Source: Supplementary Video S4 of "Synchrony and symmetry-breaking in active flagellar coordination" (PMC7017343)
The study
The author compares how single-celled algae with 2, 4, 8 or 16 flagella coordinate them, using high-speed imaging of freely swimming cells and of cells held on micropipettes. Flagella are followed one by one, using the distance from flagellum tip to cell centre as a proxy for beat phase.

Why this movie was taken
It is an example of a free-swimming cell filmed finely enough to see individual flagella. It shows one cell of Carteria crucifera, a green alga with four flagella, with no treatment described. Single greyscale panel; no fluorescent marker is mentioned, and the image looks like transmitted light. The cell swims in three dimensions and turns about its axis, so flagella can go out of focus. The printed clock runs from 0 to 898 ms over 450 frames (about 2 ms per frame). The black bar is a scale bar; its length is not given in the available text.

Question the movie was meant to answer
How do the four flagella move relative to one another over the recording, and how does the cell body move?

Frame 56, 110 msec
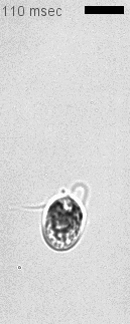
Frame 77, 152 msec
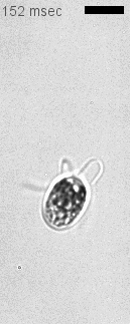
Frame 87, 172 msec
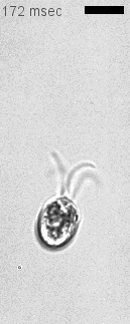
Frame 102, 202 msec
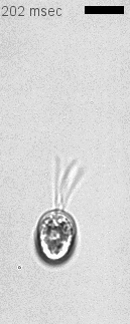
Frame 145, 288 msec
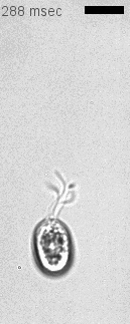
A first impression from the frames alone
Near-motionless pause with flagella held extended forward, in the middle of the reversal. Seen: about 190-216 ms the flagella hold almost the same gently splayed forward shape (202 and 204 ms are nearly identical) and the body stops, although one beat normally takes about 20 ms. By 230 ms the pair on one side is kinked mid-shaft while a flagellum on the other side is still nearly straight, so the restart may not be simultaneous. Inference: the axonemes pass through a quiescent straight state between the asymmetric stroke and base-to-tip undulation. This suggests the switch has an arrest step, either a distinct stop state or dynein inhibition at peak calcium. The background describes no stop.

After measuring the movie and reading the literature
Flagella nearly pause during one backward escape
In the one startle response filmed, a four-flagellate alga jerks backward and then keeps its three clearly visible flagella stretched forward with very little movement for about 30 milliseconds before wavy beating begins.

What is missing comes first. There is one event in one cell, no calcium measurement, and no second Carteria shock at flagellar resolution. Of four other movies opened, none could test it: Tetraselmis is too coarsely sampled, the Pyramimonas capture goes into beating without a shock, and two were only screened.

Within that limit the first reader saw correctly. The cell swims forward at about 140 um/s with a 20 ms beat, then its flagella are thrown ahead and it retreats 7.7 um by frame 95. For frames 96-110, about 30 ms, frame-to-frame flagellar motion is the lowest sustained level in the movie: 15 consecutive frames below a cut that forward swimming holds for at most 9 and undulation for 1. No frames are repeated. Three traces run on without oscillation until waves appear abruptly.

It is not a freeze. One flagellum slides slowly inward, and over four frames the change equals that of forward swimming, though less than undulation. The fourth flagellum is hidden for much of the time. The restart looks staggered by 8-10 ms, but that is about half a cycle and may be phase.

I favour a short suspension of bend initiation between two beating modes, but a start-up lag, with passive relaxation while a new wave grows, fits almost as well. The nearest paper opened, a review, reports that isolated Chlamydomonas axonemes beat asymmetrically at low calcium, stop at 1e-5 M and beat symmetrically at 1e-4 M. Rising calcium could cross that window, so the reader's arrest at peak calcium is unnecessary. Nothing here tests this.

The source describes simultaneous conversion to undulation and no pause in the passages read. Its tip-distance plot hides the hold. Its supplement plots a sharp dip in Carteria speed after the retreat peak in several traces. I do not count this as replication: speed rises again at once there, and in our movie the body stays slow even after beating resumes, so a slow body does not show still flagella. Figures 1, 2 and 4 add nothing on this point.

Verdict: a real, brief near-pause of three visible flagella in one shock. The body-speed dip is already plotted; the flagellar step appears undescribed in what I could read, and older stop-response papers were out of reach. The decisive test is many shocks filmed at 500 frames per second or more, with curvature traced along all four flagella and external calcium varied.

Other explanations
1) Mechanical or start-up lag: passive relaxation while a new wave grows from small amplitude, with no separate arrest state. For: steady inward slide and sizeable 4-frame change. Against: abrupt rise over frames 110-114. Probability 0.45; not separable from the favoured reading by this movie. 2) A brief entry into the stop state described for Pyramimonas. For: stops exist in related algae. Against: about 10 s there against 30 ms here, and they precede shocks. 0.1. 3) Out-of-plane or low-amplitude beating. For: defocus, hidden fourth flagellum. Against: no oscillation in the three traces. Low body displacement is weak evidence, because the body also barely moves once beating resumes. 0.1. 4) Wall contact or depth change. For: body contrast changes during retreat; chamber about 50 um deep. Against: no contact seen. 0.07. 5) Repeated frames: excluded. Figures are not exclusive.

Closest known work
Nearest opened: PMC4415241 (passages), a review stating that reactivated Chlamydomonas axonemes are quiescent at 1e-5 M calcium between asymmetric and symmetric beating; same order of states, but demembranated, steady state and another genus. Bessen 1980 itself was not opened. PMC7017343 (source): body-speed dip plotted; flagellar hold not described in what I read. PMC7616082 (passages): Pyramimonas octopus run-stop-shock; stops about 10 s, preceding shocks. PMC9683786 (passages): shocks of up to 20 ms, no internal pause found. PMC11621555 and PMC6208428 (passages): waveform switching and backward swimming in Chlamydomonas, no pause in passages read. Left as new: only a flagellar-level description of a roughly 30 ms hold in one live Carteria shock. Older 'stop response' and electrical-stimulation papers (cited) could not be read and may already report it.

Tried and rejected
Uncorrected frame difference: pause 3.4, forward 4.4-4.6, undulation 8.2, noise 2.3; single forward frames fall as low as the pause, so the level alone is not diagnostic and the evidence is run length. The half-of-undulation cut was chosen after seeing the data; a second region and two fixed cuts keep the pause as longest run, but the second forward run reaches 9 frames below 6.3. 4-frame change does not separate pause from forward swimming. Fig. S3b as replication of the flagellar hold: withdrawn, since speed stays low here even after beating resumes. Comparable hold on return to forward swimming: none as long; longest exit run 6 frames. SV7 as replicate: too coarse. SV6: no shock seen.

